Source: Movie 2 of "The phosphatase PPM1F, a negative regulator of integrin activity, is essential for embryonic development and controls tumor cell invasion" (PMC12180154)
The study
The authors remove or alter PPM1F, a serine/threonine phosphatase earlier reported to act on the integrin β1 subunit and on the kinase PAK, in mice and in normal and tumour cell lines, and test what it does in development, adhesion, migration and invasion.

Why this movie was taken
It shows human A172 glioblastoma cells in which PPM1F was knocked out by CRISPR/Cas9; a companion movie shows wildtype A172 cells. Cells were serum-starved, held in suspension for 45 min, then seeded on a dish coated with 2 µg/ml of a fibronectin fragment (an integrin ligand). Label-free live holotomographic microscopy, greyscale, no fluorescent marker; images were contrast-adjusted and sharpened. Single panel; black side bars are padding. One image every 4 min for 2 h 16 min; the printed clock (hh:mm) starts at 00:00, 30 min after seeding. No scale bar is visible in the first and last frames.

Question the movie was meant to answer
How do the shape, covered area and edges of cells without PPM1F behave over time on fibronectin?

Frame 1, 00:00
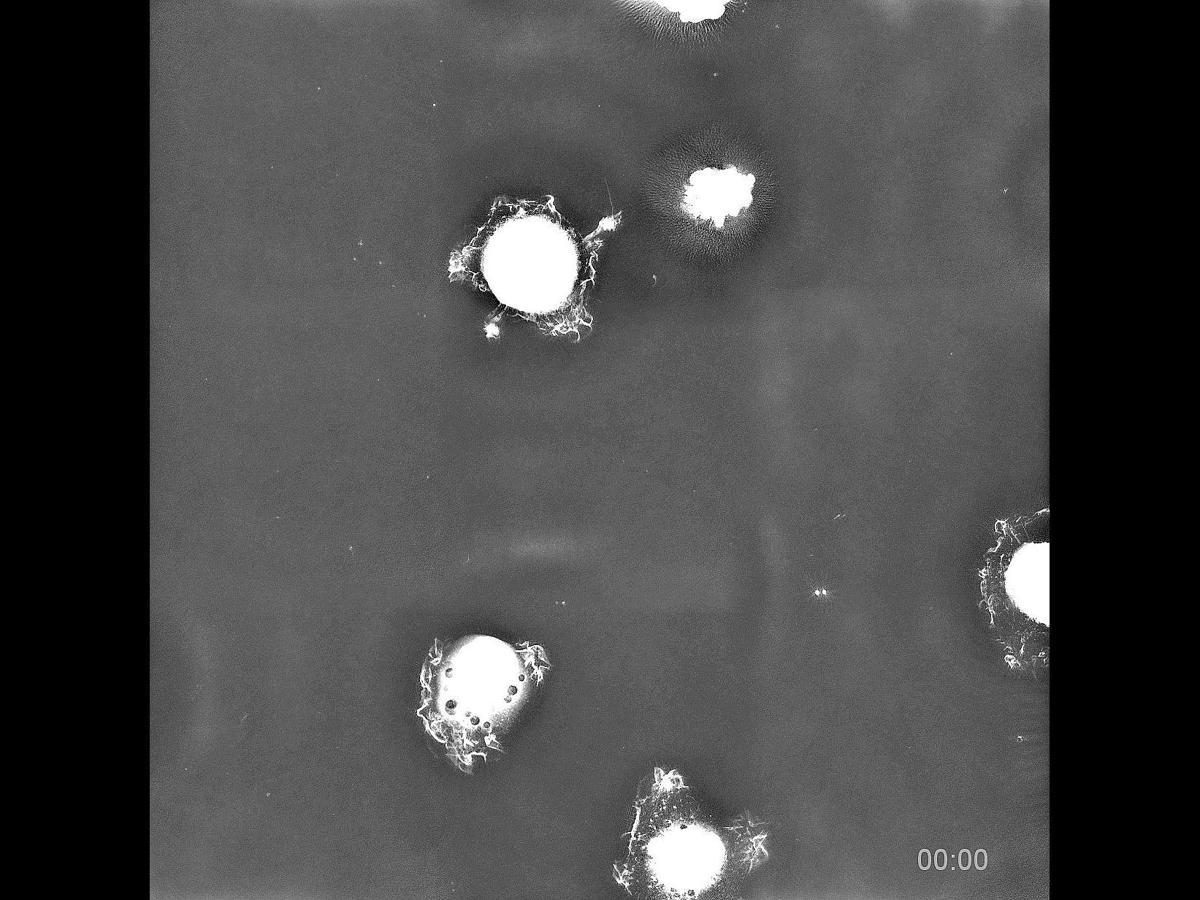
These are glioblastoma cells rebuilding their attachment to a surface after being held in suspension. Normally, integrins such as α5β1 bind fibronectin, and talin and kindlin on the β1 tail help activate them and, with other adaptors, couple them to actin. Signalling through FAK, Src and Rac then drives Arp2/3-dependent actin polymerisation, pushing out a thin lamella that new adhesions hold down. PPM1F dephosphorylates PAK, a Rac/Cdc42 effector that controls actin and contractility (PMC7547661). It has also been reported to dephosphorylate the β1 tail and so favour integrin inactivation, but a later study found no difference in that phospho-signal between wildtype and PPM1F-knockout A172 cells and suspects other targets (PMC8761493). The movie asks how spreading and edge dynamics behave without it.

At 30 min after seeding, most cells are in early spreading. Their mass is still piled in a thick, rounded body, bright because contrast here follows refractive index, while a thin, uneven skirt has begun to extend. Its margin is crowded with bright folds, probably actin-rich ruffles where membrane lifts instead of staying anchored. The central cell also carries two stalked protrusions with ruffled tips. One lower cell contains dark, low-index vacuoles, possibly macropinosomes. The compact, lumpy neighbour has no visible lamella and may be unattached, blebbing or dying; a cell cut off by the upper frame edge shows the same lobes. In the wildtype movie at this clock time, cells already have continuous, rounded lamellae, and isolated ones cover 1.5 to 2 times the area of the central and vacuolated cells, if the scales match.

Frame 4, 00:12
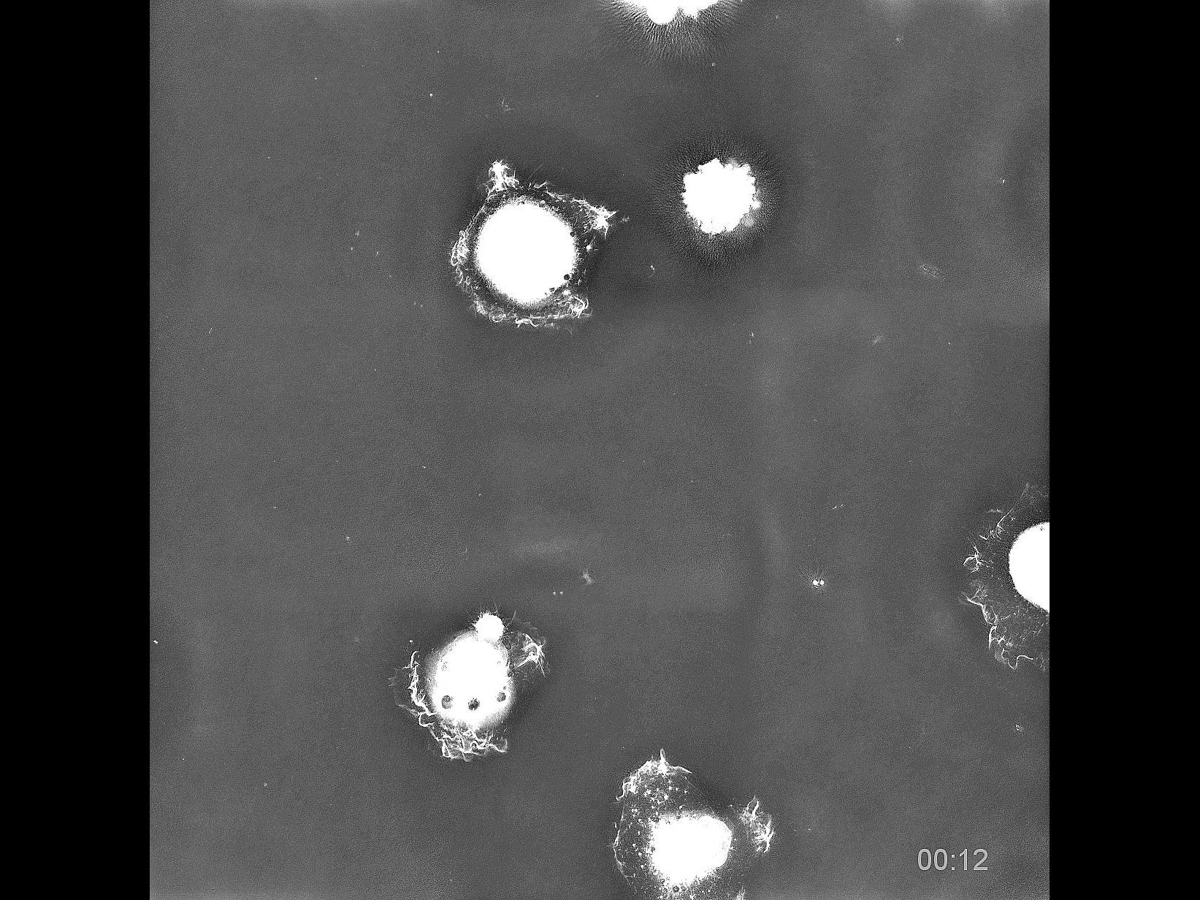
The cells are turning scattered protrusions into a more continuous attached margin, but their edges remain restless. On the central cell, the lower stalk is absorbed into the skirt by about 00:08 and the upper one shortens as its base broadens, while a new ruffled corner forms elsewhere by 00:12. Webbing between protrusions probably reflects Arp2/3-driven lamella filling in from points already held by integrins; ruffles that move around the rim suggest Rac activity shifts from place to place, with no lasting front. The lower cell beside the frame edge and the one at the side also widen their thin lamellae, while the bodies stay thick.

The vacuolated cell now shows three larger vacuoles instead of many small ones, consistent with fusion, though some may have shrunk or left focus. It also pushes out a rounded knob, probably a bleb. The compact cell's lobes change every few minutes without a lamella forming, which supports active, contractile blebbing, though dying remains possible.

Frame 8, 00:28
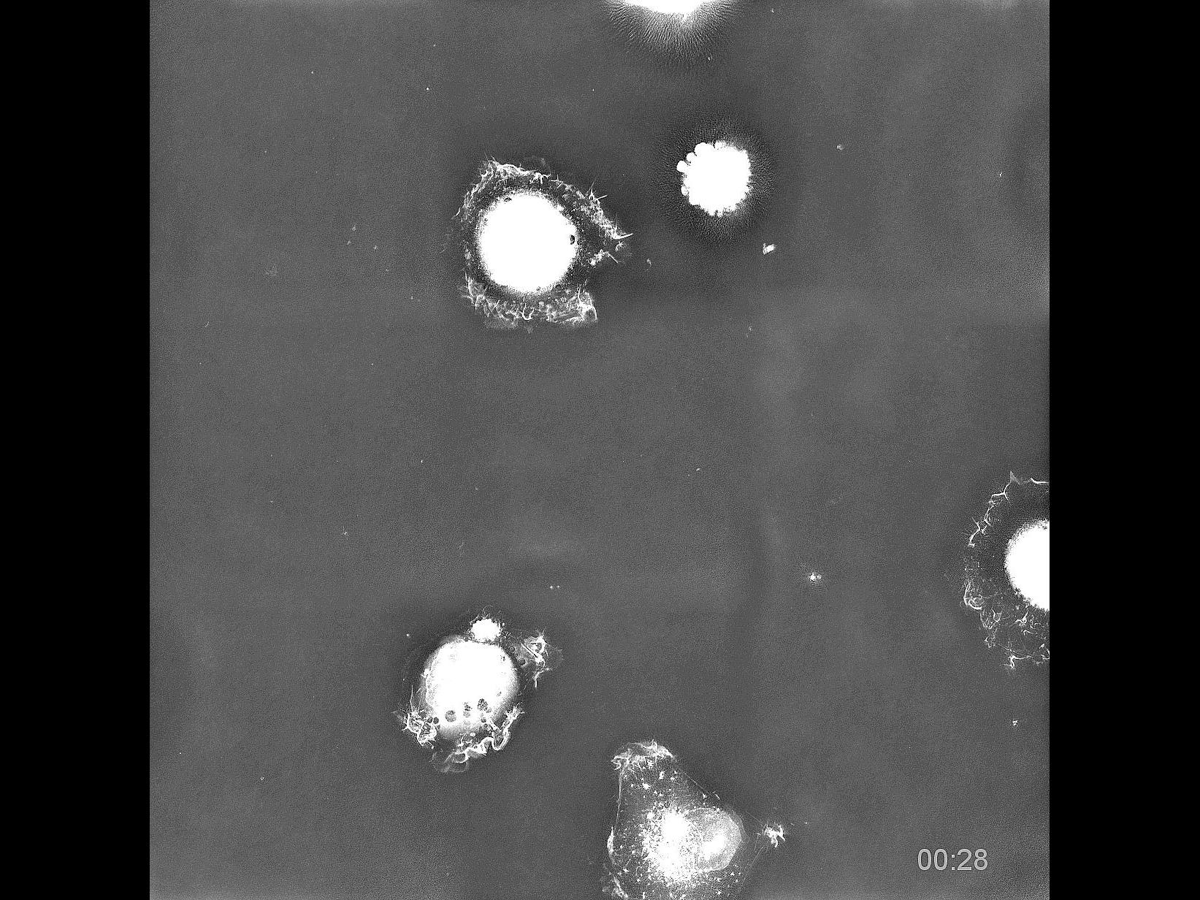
The cells are now diverging. The one at the lower frame edge goes from thick mound to flattened cell: its nucleus and granules emerge from the saturated body by about 00:20, and smooth, nearly straight margins link ruffled corners by 00:28. That shape suggests actomyosin tension between a few adhesion-held corners. Its side protrusion narrows to a thin stalk whose ruffled tip stays out, probably because the base retracts while the tip remains attached.

The central cell absorbs its upper stalk by 00:16 and is ruffled around most of its rim by 00:20, as its footprint grows by about 15%. It then draws out a pointed corner beside a persistent notch and stops gaining area to 00:28. The flattening cell gains a similar fraction of footprint, so what separates the two is less how far their edges reach than whether the thick body sinks into the lamella; the central one stays thick.

The vacuolated cell again shows more, smaller vacuoles, so simple fusion now looks unlikely. Its knob persists and shrinks slowly, unlike typical blebs, which retract within a minute or two. The compact cell keeps blebbing without a lamella.

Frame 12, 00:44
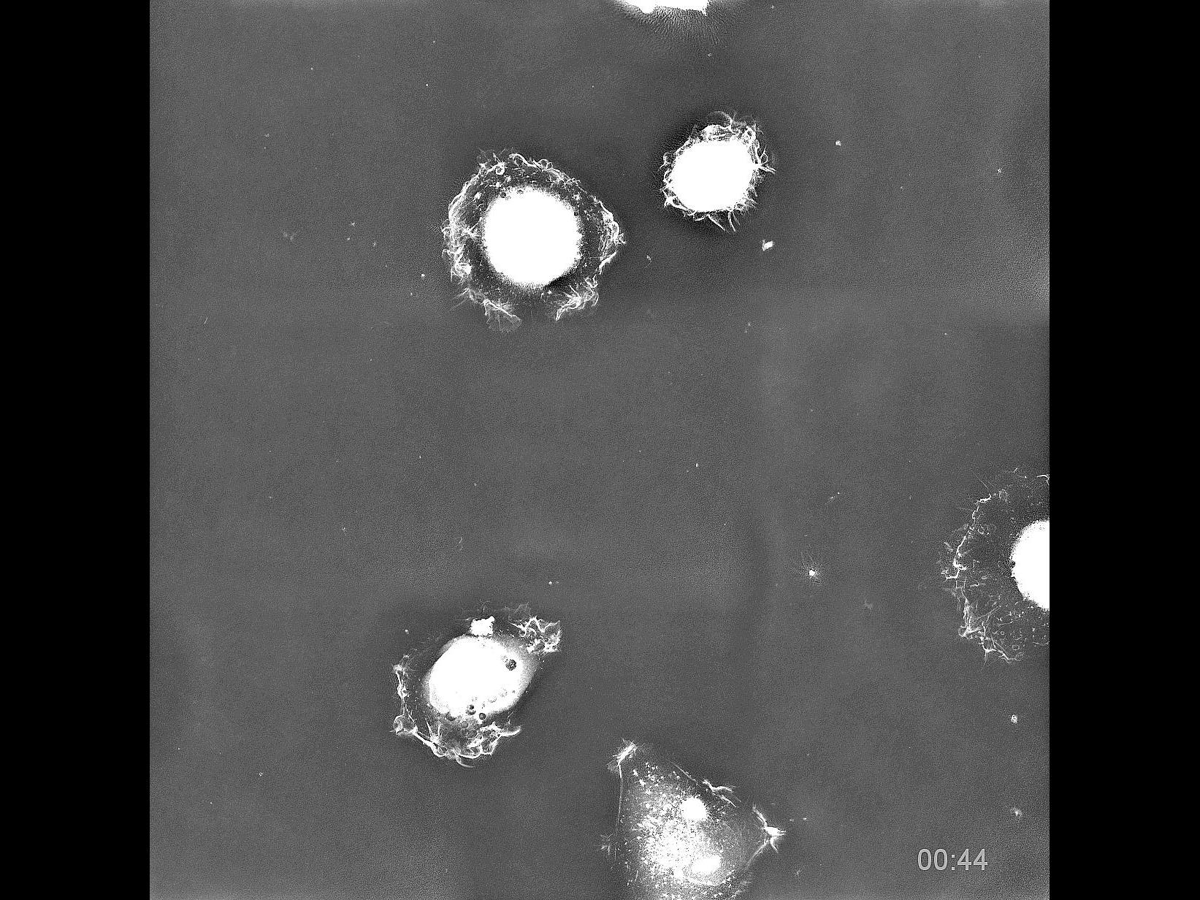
The compact cell has switched from blebbing to adhesive spreading, which rules out my earlier suggestion that it was dying. It still blebs at 00:32, but by 00:36 its lobes have given way to a thin skirt with folds and spikes, and by 00:44 ruffles encircle a broader body and its footprint has nearly doubled. Such a fast change suggests that integrin engagement shifted the cortex from contraction, typically Rho/ROCK-driven, to Rac- and Arp2/3-driven protrusion; neither pathway is visible here.

The central cell closes its notch into a nearly continuous ring by 00:40, then opens a new gap at its lower margin by 00:44, so its edge still gains and loses ground while the body stays thick. The side cell widens its lamella. The vacuolated cell gains no area until about 00:36; instead its body is drawn out between the lower lamella and the upper ruffled corner, probably by pulling on both ends, and only then does its footprint grow.

The flattened cell loses its stalk by 00:36, then ruffles outward again there, forming a broad corner by 00:44. Meanwhile its upper edge narrows to a point, probably as tension concentrates on fewer adhesions.

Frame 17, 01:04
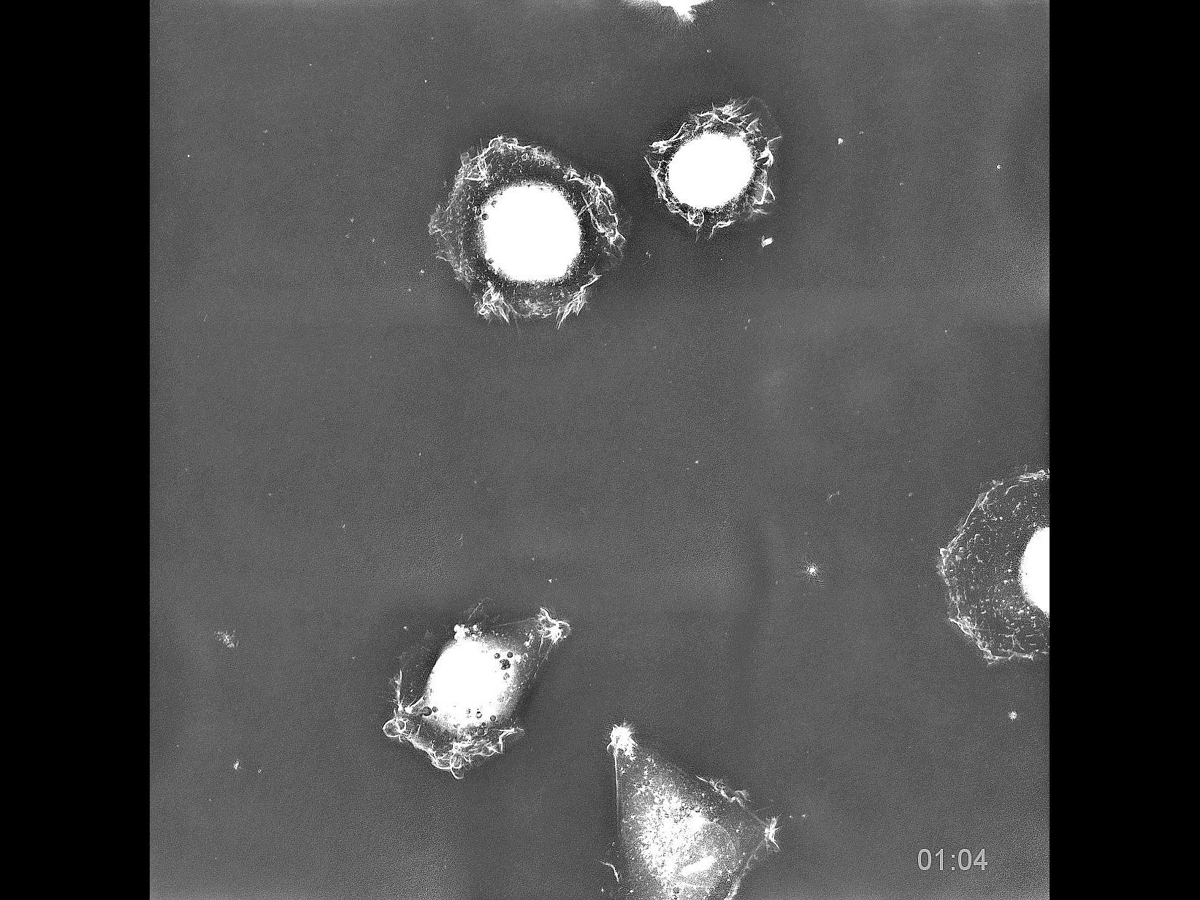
The cells are still gaining ground on fibronectin, but slowly, with much of the edge activity going into turnover. The central cell closes its lower gap by 00:48, pushes out one flank until about 00:52, pulls it back by 00:56, then notches and refills elsewhere. Its footprint ends about 14% larger while its body stays thick, as if Rac-driven ruffles often lift before adhesions anchor them but sometimes hold. The formerly blebbing cell differs: its heavily ruffled skirt widens all round and adds about a third to its footprint, supporting a lasting switch to adhesive spreading.

The side cell absorbs a transient point into a smooth, rounded margin by 01:04, suggesting more even anchorage. The vacuolated cell gains nothing overall: its lower lamella retracts and re-extends, and its upper one narrows to a ruffle-tipped corner with taut sides, keeping it elongated, probably through contractility between two adhesive ends. Its knob has shrunk to small fragments.

The flattened cell's upper corner broadens and ruffles around 00:52, then sharpens again slightly farther out, so tension-bearing corners are renewed too.

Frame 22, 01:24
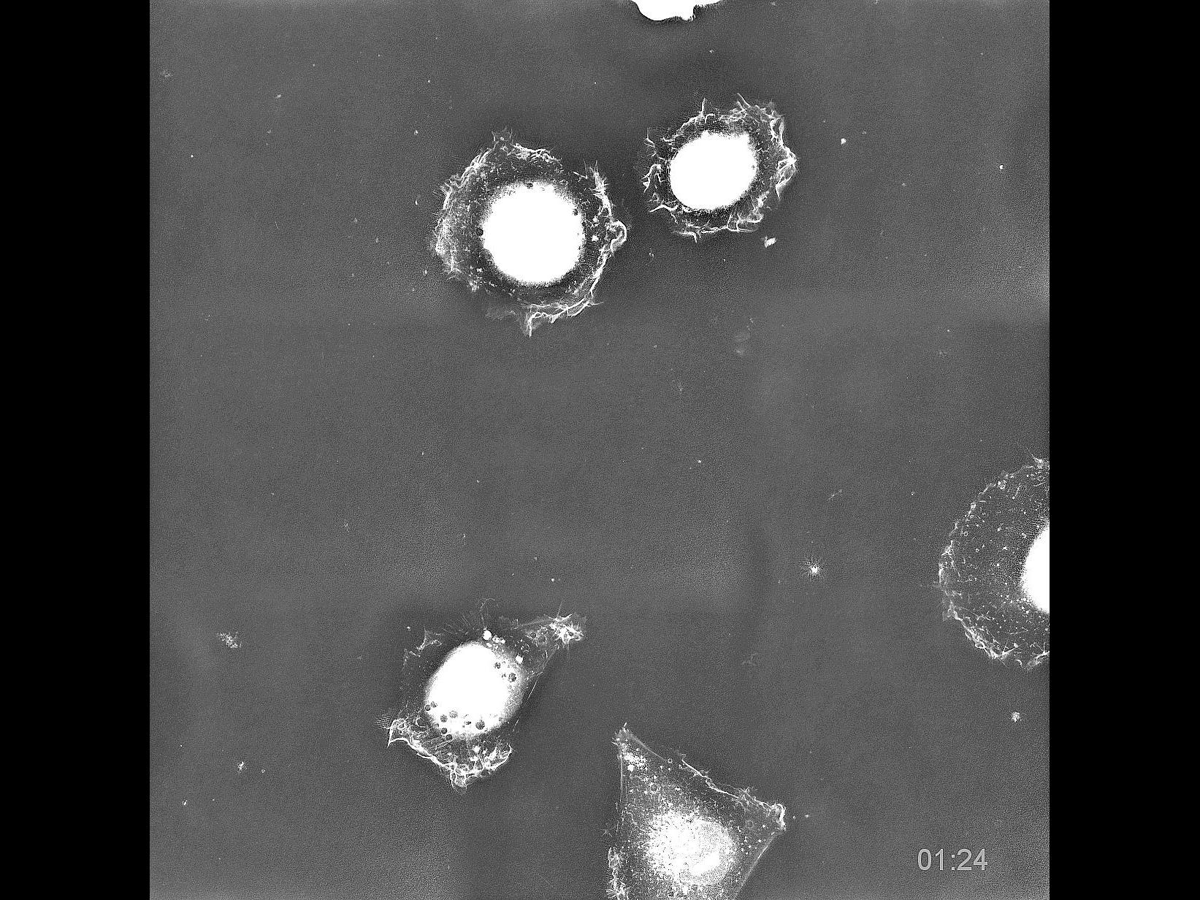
Most cells now sit near a balance between protrusion and retraction, so their edges keep turning over while footprints change by a tenth or less. In the central cell, ruffles join across the lower rim by 01:08, that rim becomes thin and nearly smooth by 01:16, and a fresh, folded lamella pushes out there by 01:24. The opposite flanks go through their own cycles; roughly 6% of the footprint is gained and lost every 4 min with no net change, so Rac activity probably still shifts locally without setting up a lasting front. The formerly blebbing cell is the exception: it adds nearly another third, mainly on the side away from the central cell, where a large ruffle at 01:12 is followed by a wider skirt.

The vacuolated cell's ruffled corner advances between taut edges, while a faint sheet with patchy ruffles runs along one flank. Relative to debris stuck to the dish, its body has crept about 0.4 body diameters toward the lower lamella since 00:00, which the drifting field hides. The flattened cell's upper corner stays put but loses its dense ruffles, while ruffling spreads along its sides; adhesion there apparently outlasts protrusive activity. The side cell holds its rounded margin.

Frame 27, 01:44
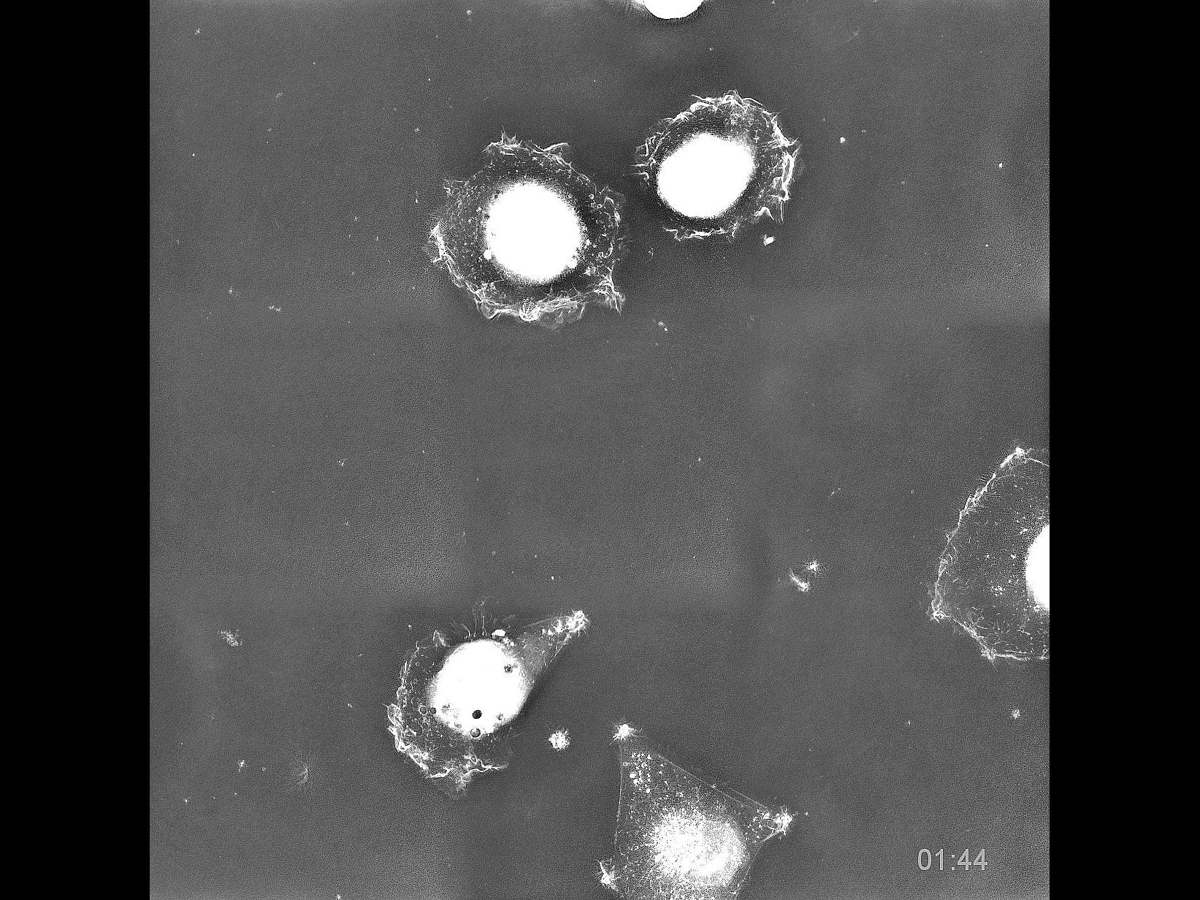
Tension now shapes the flatter cells, while the thick-bodied ones keep recycling their rims. The side cell loses its rounded margin: a corner forms by 01:28, and by 01:44 straighter edges link several ruffled points, so the even anchorage I inferred earlier was temporary. The flattened cell goes further, with ruffles leaving its sides and persisting mainly as compact tufts at its corners. Actomyosin is probably pulling on fewer, stronger adhesions, with Rac-driven protrusion surviving mostly there.

The vacuolated cell pulls its lower lamella back by about 01:32, then rebuilds it as a broad ruffled crescent opposite a tapered, tuft-tipped process. This resembles front–rear polarity, but the body barely moves, so migration has not been shown.

The central cell makes a ruffled corner at 01:36, loses it by 01:40 and partly rebuilds it by 01:44, with little net gain. Its formerly blebbing neighbour likewise keeps ruffling all round without clear flattening, so spreading remains uneven between cells of one genotype.

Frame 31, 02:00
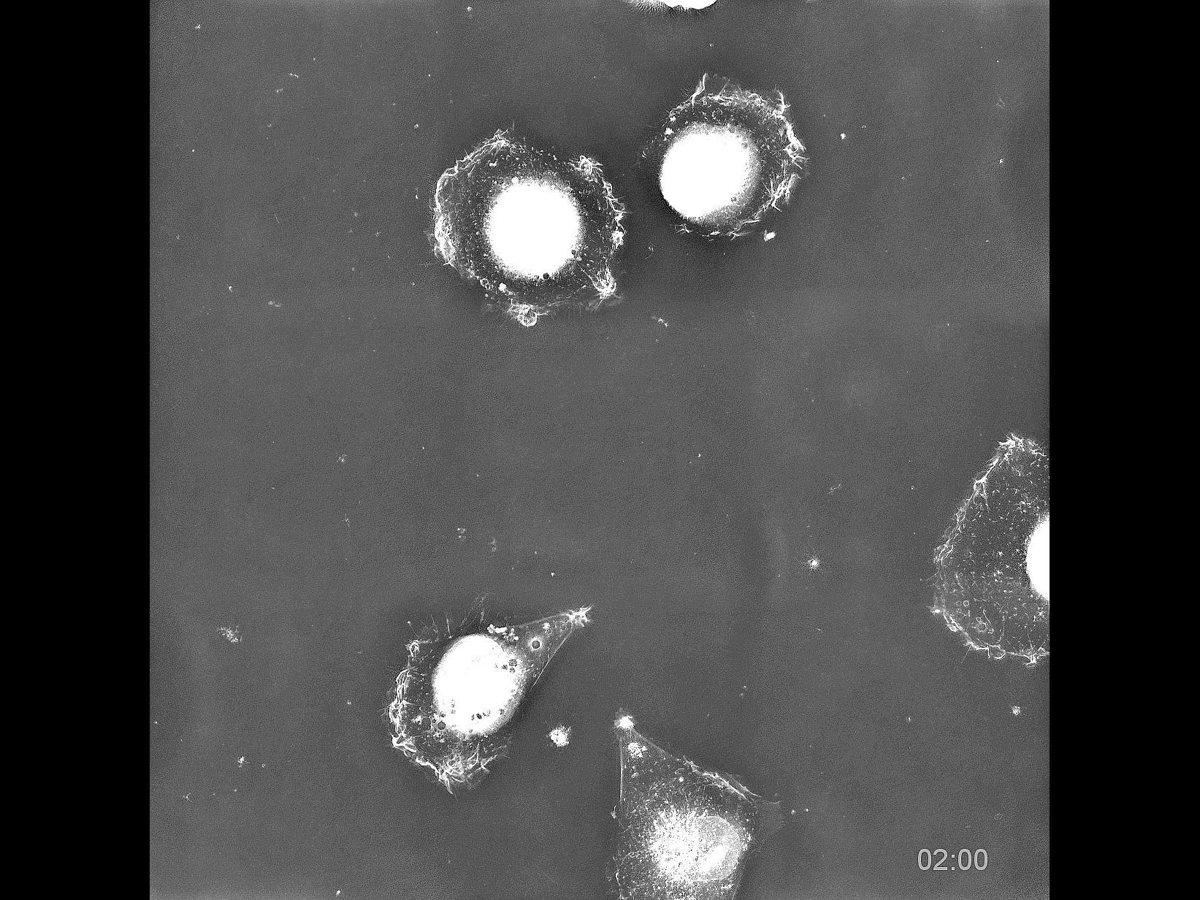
The cells keep remodelling their edges with little net gain in area, but some now distribute protrusion less evenly. The formerly blebbing cell loses most ruffles facing the central cell by 02:00 while its far-side lamella grows, so that the far side covers more than twice the area of the near one and the body sits off-centre. Local loss of Rac activity could explain this. Contact with its neighbour is a weak explanation: the two margins come close at 01:48 without clearly touching, but were about as close at 01:20 and 01:32 without such a loss. Its body also starts to slope into the lamella by about 02:00, a first sign of thinning.

The central cell flattens its lower rim into a straight band at 01:52, then loses most ruffles there, keeping a corner tuft and a small folded knob.

The flattened cell loses its lower side tuft by 01:52, and its opposite corner opens into a thin sheet with ruffles along the adjoining edge. Only its upper corner holds, so my idea that protrusion was becoming confined to corners was premature.

The vacuolated cell keeps its tapered process, which has carried vacuoles since about 01:28, opposite the ruffled crescent. Its body stays put, so this is still shape polarity without demonstrated migration.

